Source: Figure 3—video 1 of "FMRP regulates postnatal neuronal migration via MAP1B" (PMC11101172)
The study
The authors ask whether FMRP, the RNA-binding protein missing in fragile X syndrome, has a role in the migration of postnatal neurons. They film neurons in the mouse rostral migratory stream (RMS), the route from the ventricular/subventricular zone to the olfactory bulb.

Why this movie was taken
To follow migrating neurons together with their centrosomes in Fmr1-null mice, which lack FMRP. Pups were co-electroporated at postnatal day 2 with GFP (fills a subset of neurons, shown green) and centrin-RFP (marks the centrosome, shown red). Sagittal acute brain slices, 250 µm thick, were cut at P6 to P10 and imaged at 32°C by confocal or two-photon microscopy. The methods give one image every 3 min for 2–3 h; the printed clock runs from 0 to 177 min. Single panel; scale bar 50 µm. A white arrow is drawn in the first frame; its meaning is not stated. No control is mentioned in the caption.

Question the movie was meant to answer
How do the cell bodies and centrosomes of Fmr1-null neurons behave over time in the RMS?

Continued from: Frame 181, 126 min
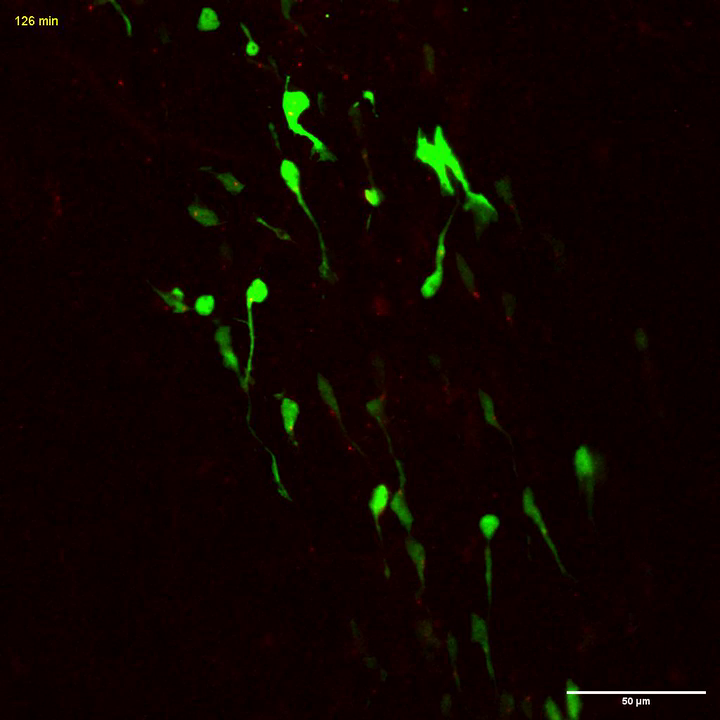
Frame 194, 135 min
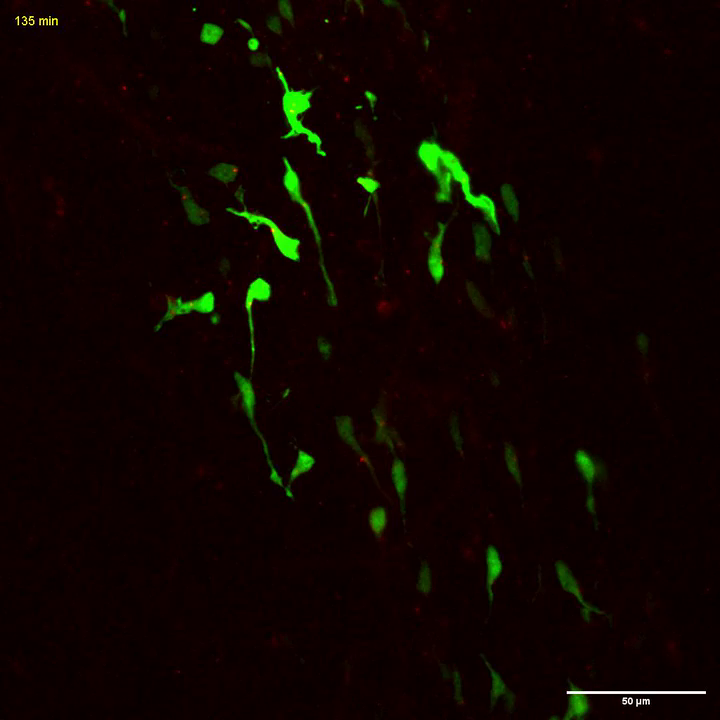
One Fmr1-null neuron advances its nucleus toward a distal anchor: the cell beside the round body moves about 15 µm, mostly after 129 min, while the tip of its long process barely shifts. In other neurons the pace differs. A downstream neuron jumps about 11 µm by 129 min and then slows, whereas its neighbour glides about 28 µm while its leading process moves ahead and forks.

Two neurons move against the flow. The upstream traveller shifts about 10 µm as its body and swelling merge. Below the bright pair, another neuron keeps its centrosome about 12 µm upstream of its body at 126 min, and the body moves about 7 µm toward it.

The horizontal neuron has not severed its swelling: a thicker bridge now rejoins it to the body, so the predicted nucleokinesis looks delayed rather than abandoned. A small round GFP-filled fragment lies free at its rear from 129–132 min and dims, perhaps shed cytoplasm.

A bright neuron appears process-first, its body visible by 132 min. It probably entered the focal plane; its process and centrosome lie on its upstream side, but its body has not yet shown a direction. Whether upstream movement is unusually frequent needs a control.

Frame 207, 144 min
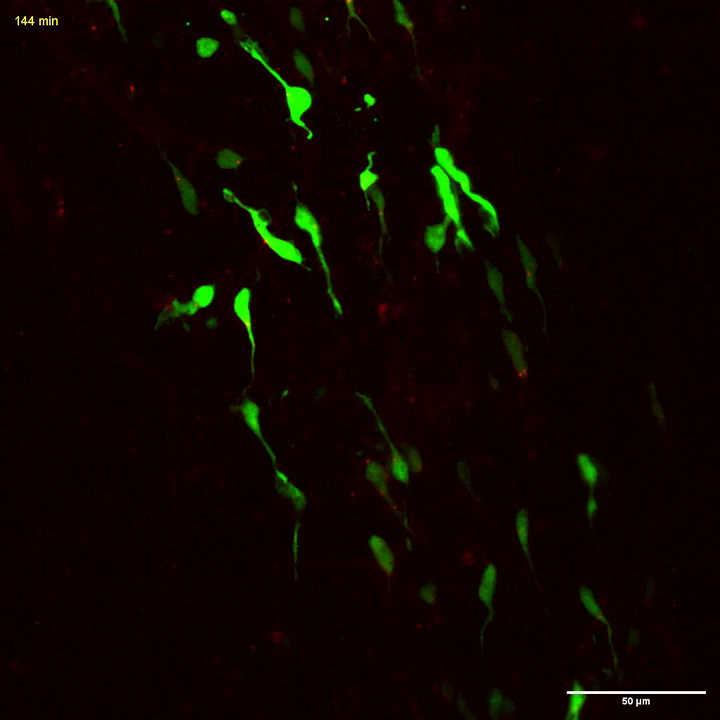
The round Fmr1-null neuron beside the horizontal one starts to follow its chosen route. Its centrin-RFP spot slides about 3 µm into the process by 138 min while the body stays hooked. Between 141 and 144 min the body swings into line with the process as a teardrop, so long stalling did not break centrosome-nucleus coupling. Farther downstream, a dim neuron advances about 23 µm with its centrosome at the front. In the centre, another moves about 15 µm, fastest by 138 min, while its process tip gains only about 4 µm, again consistent with anchorage.

The bright neuron near the upstream end begins to switch polarity. Its branched downstream process beads and shrinks by 138 min, then its upstream process lengthens by about 16 µm. Its centrosome, until 135 min at the base of the downstream process, crosses about 6 µm to the upstream side by 144 min while the body stays still.

Below the bright pair, the second upstream-moving neuron advances about another 10 µm. The bright neuron that entered the field elongates downstream although its centrosome remains on its upstream side, so its direction is uncertain. Without a control, FMRP's contribution remains open.

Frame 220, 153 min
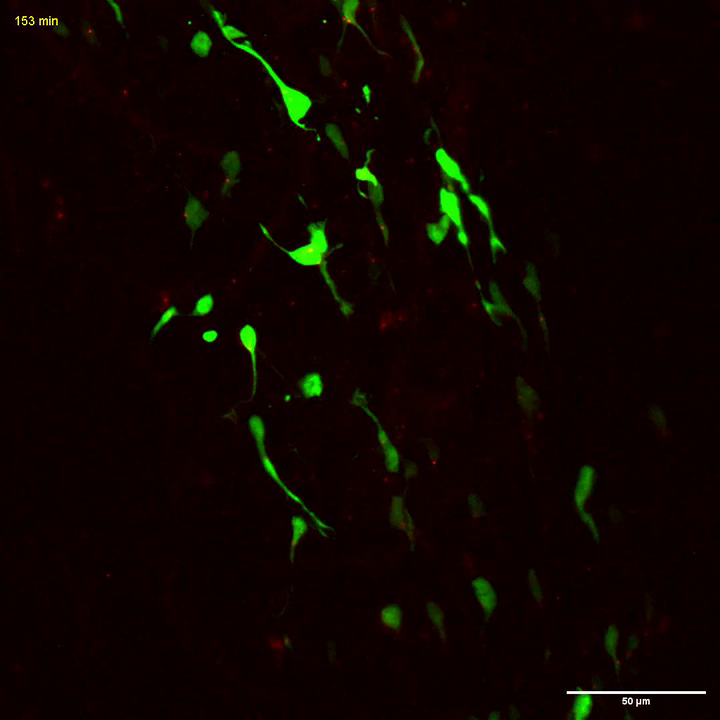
The round Fmr1-null neuron beside the horizontal one completes nucleokinesis along the process it chose much earlier. Its body advances about 12 µm, more than half by 147 min, with centrin-RFP at the process base, while the process tip barely shifts, again consistent with anchorage.

The bright neuron whose direction was uncertain moves downstream and sideways, with its centrosome on the upstream side of its body at 144–147 min. Its body therefore sets off ahead of its centrosome, an exception to the usual order. A hollow, thin-walled protrusion appears ahead by 147 min, then the body and centrosome reach the neighbouring neuron by 153 min and the upstream process narrows as a trailing tail. The protrusion may be a bleb or ruffle.

In the bright pair, one neuron compacts while extending a thin process roughly 25 µm; its partner pinches between its body and a forward swelling. The neuron near the upstream end lengthens its upstream process further and now keeps its centrosome at that process's base, supporting repolarization although its body has not moved and another cell overlaps the tip.

The horizontal neuron's bridge thins again, so its nucleus still lags, or two cells are involved. Without a control, these delays cannot be attributed to FMRP loss.

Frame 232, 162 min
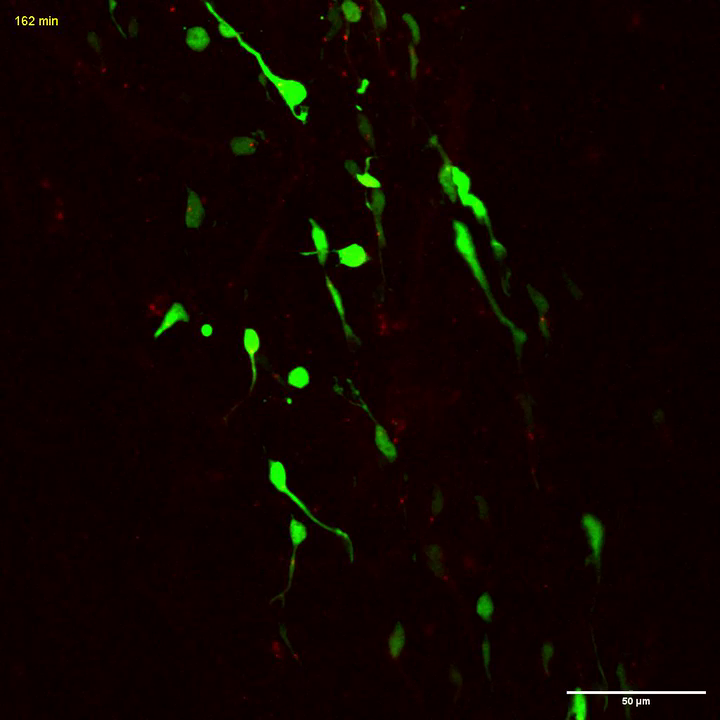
Two long-prepared Fmr1-null neurons now bring their nuclei forward. The horizontal neuron's body and swelling stay apart at 156 min, join as one elongated body by 159 min and compact by 162 min. This favours one cell with a long-delayed nucleokinesis over two cells. Nearby, the neuron with the long curved process shifts its body slowly, then jumps about 12 µm into its swelling after 159 min while its process tip also advances.

In the centre, the bright neuron that had reached its neighbour passes across it. It spreads a dim, veil-like protrusion at 156 min, its body moves to the neighbour's far side by 159 min, and it keeps a thin trailing process. The neighbour then stands out as a separate neuron, with a centrin-RFP-containing swelling far ahead of its body, joined by a very thin link, so its nucleus has yet to follow.

One neuron of the bright pair advances about 14 µm behind a long process. The neuron near the upstream end shifts its body about 4 µm upstream, and its centrosome stays at the base of its upstream process, so its slow body movement now follows the new polarity.

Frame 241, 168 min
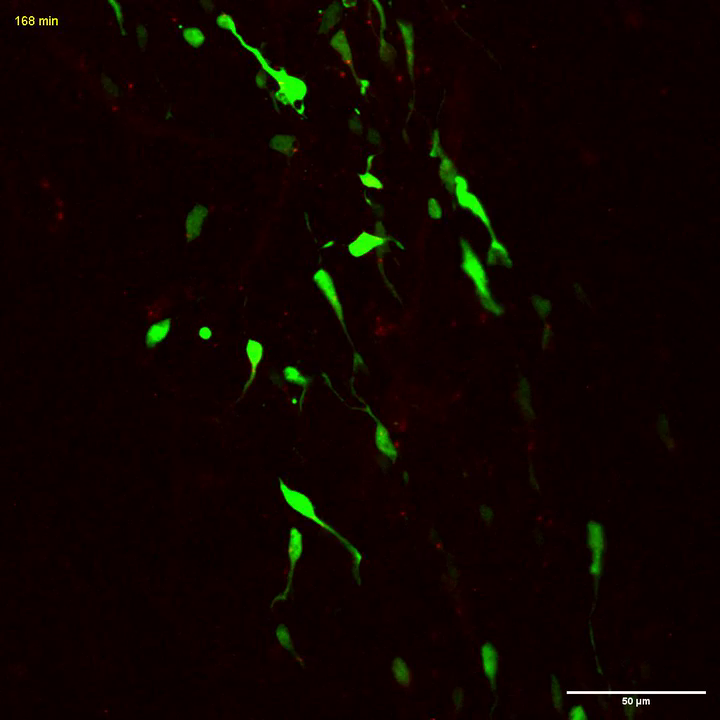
Three Fmr1-null neurons pull their nuclei into swellings made beforehand. The central neighbour does what its swelling predicted: its thin link widens, body and swelling fuse by 165 min, and by 168 min the body lies about 15–17 µm ahead behind a tapered process. A downstream neuron advances about 19 µm, mostly by 165 min. The neuron with the long curved process runs almost a whole cycle in 6 min: a swelling forms beyond a narrow neck by 165 min, then body and swelling merge as a spindle with a pointed rear, consistent with rear contraction.

One of the bright pair loses its long process as its body moves up, probably combining nuclear advance with tip withdrawal. The upstream-travelling neuron keeps its body still while its process forks near the central neuron's growth cone; contact or overlap is possible. The neuron near the upstream end also pauses: its body stays still and ruffles on its downstream side, but its centrosome remains at the base of the upstream process, so its new polarity persists without movement.

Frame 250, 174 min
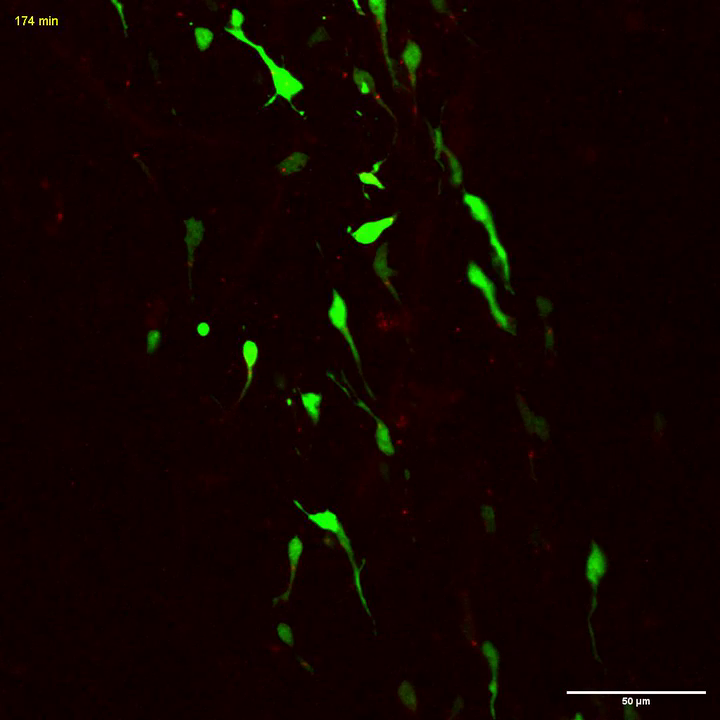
The centrosome leads the nucleus again in a dim central Fmr1-null neuron. Its centrin-RFP moves about 9 µm forward by 171 min and then holds still while the body follows, narrowing the gap from roughly 14 to 6 µm. A brighter overlapping neuron partly hides the first phase.

In two bright neurons, body and leading process move together. One advances about 11 µm as its splayed growth cone narrows and passes downstream. The neuron with the long curved process advances about 11 µm, mostly by 171 min, as its process straightens and lengthens by nearly 20 µm. Strong tip anchorage is therefore not always needed. A nearby hooked neuron loses its process and rounds up, yet shifts about 12 µm.

The upstream-travelling neuron withdraws or redirects the branch near the passing growth cone, so any contact did not last. The neuron near the upstream end replaces its ruffles with two thin downstream processes, but its centrosome moves about 5 µm up into the upstream process while the body shifts only 2–3 µm. This centrosome-first order strengthens the case for repolarization.

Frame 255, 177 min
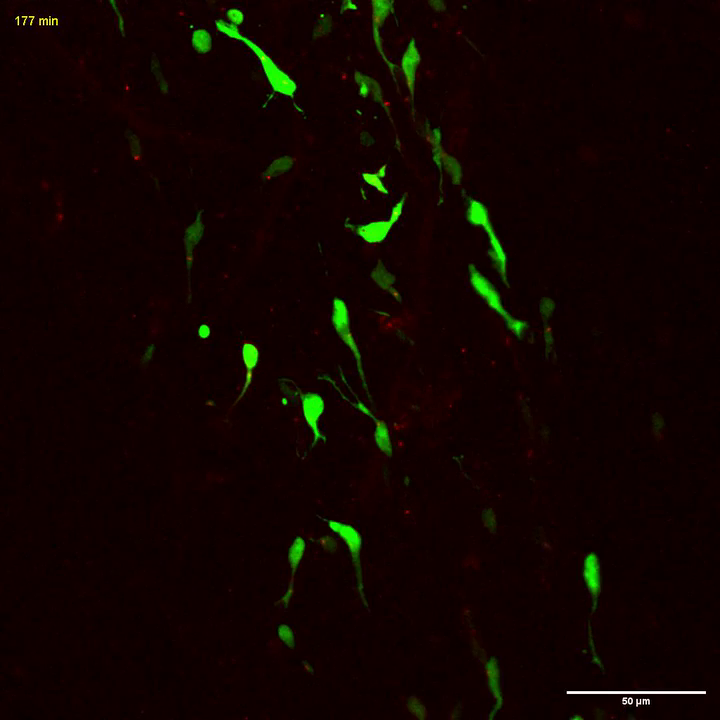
These Fmr1-null neurons are still cycling out of step as the recording ends. A bright neuron on the downstream side moves its body about 10 µm into its leading process as its trailing process shortens, consistent with forward pulling plus rear contraction. Its leading tip withdraws by roughly 9 µm, so distal anchorage either failed or the tip left focus.

In a dim central neuron, body and centrin-RFP now advance together by about 5–6 µm, so the gap stops closing.

Three neurons end pointing upstream. The one that has travelled that way throughout keeps its body still while a small swelling appears about 12 µm ahead in its forked process, possibly preparing another step. In the neuron near the upstream end, the centrosome advances another 6 µm to lie about 11 µm up the upstream process while the body shifts only about 2 µm, so it has repolarized even though its nucleus has hardly followed. The bright neuron that had crossed its neighbour now extends a tapered upstream process with centrin-RFP inside it.

FMRP loss therefore permits centrosome-led migration in either direction; whether it makes upstream movement more common needs the control.

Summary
Newborn neurons in this Fmr1-null RMS migrate by repeated, unsynchronized cycles. A neuron extends or reorients its leading process, often moves its centrosome into a swelling ahead, then draws its nucleus-bearing body forward and pauses. Microtubule pulling and rear actomyosin contraction are the likely forces, but neither was imaged.

Most neurons moved along the drawn arrow. Some bodies jumped about 10–12 µm within 3 min (6–9, 60–63 min), while others glided or stalled. Centrosome-body gaps opened and closed (33–42, 87–99, 168–174 min). A few neurons went the other way. One faced upstream from 0 min and moved almost 90 µm upstream by 177 min in the same stepwise manner; a second moved about 17 µm upstream at 126–144 min. A dim neuron truly reversed: its centrosome crossed its body at 30–42 min and entered a new upstream process by 54 min, and its body followed by 63 min. A bright neuron began to repolarize at 135–144 min. One neuron that chose its process by 117 min moved its body along it only at 141–153 min. A horizontal neuron's swelling, present by 117 min, was joined by its body only at 159–162 min, if it was one cell.

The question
The movie answers the question partly. Fmr1-null cell bodies still advance in steps with variable pauses; most go downstream, but some travel upstream, reverse or stall. Where centrin-RFP can be assigned to a cell, the centrosome usually lies at the front of the body or in the leading process, and in several neurons it clearly moves first and the body follows. The best evidence is at 33–42, 87–99 and 168–174 min; 30–63 min shows the same order during a reversal. One neuron is an exception: its body set off at 144–150 min with the centrosome behind. Coupling therefore persists without FMRP. Many centrin spots cannot be assigned, and neurons overlap or leave focus. This movie has no control for the centrosome. In the paper's control movie of GFP-filled neurons, one body stayed within about 10 µm for some 50 min while another advanced about 80 µm, so a long pause alone is not a sign of FMRP loss. Whether speed, pause length, directionality or centrosome dynamics are abnormal cannot be shown here.

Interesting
1. Centrosome relocation precedes a change of direction. In the dim neuron the centrosome crossed the body and led into a new process before the body turned (30–63 min), and in the bright one it moved from the downstream to the upstream side and then about 11 µm ahead (135–177 min) while the body shifted only about 9 µm. I am fairly sure of the order, less so of causation. Cortical interneurons reverse in a similar way (PMC10695954). Laser ablation of the centrosome before the turn, with reversals counted in wild-type slices, would test this.

2. Nuclei can lag for tens of minutes behind a swelling or chosen process, then move quickly (60–63, 141–153, 159–162 min). A threshold in rear contraction or nuclear deformation might release them. The delays are clear; the mechanism is a guess. Imaging a nuclear label with a myosin II reporter, with and without blebbistatin, would test it.

3. Some bodies advance toward a nearly fixed process tip (90–96, 126–135 min), whereas in others body and tip move together (168–174 min). Neurons may switch between anchored and gliding modes. I am moderately sure, because tips can leave focus. Volumetric imaging with adhesion reporters and adhesion blockade would test this.

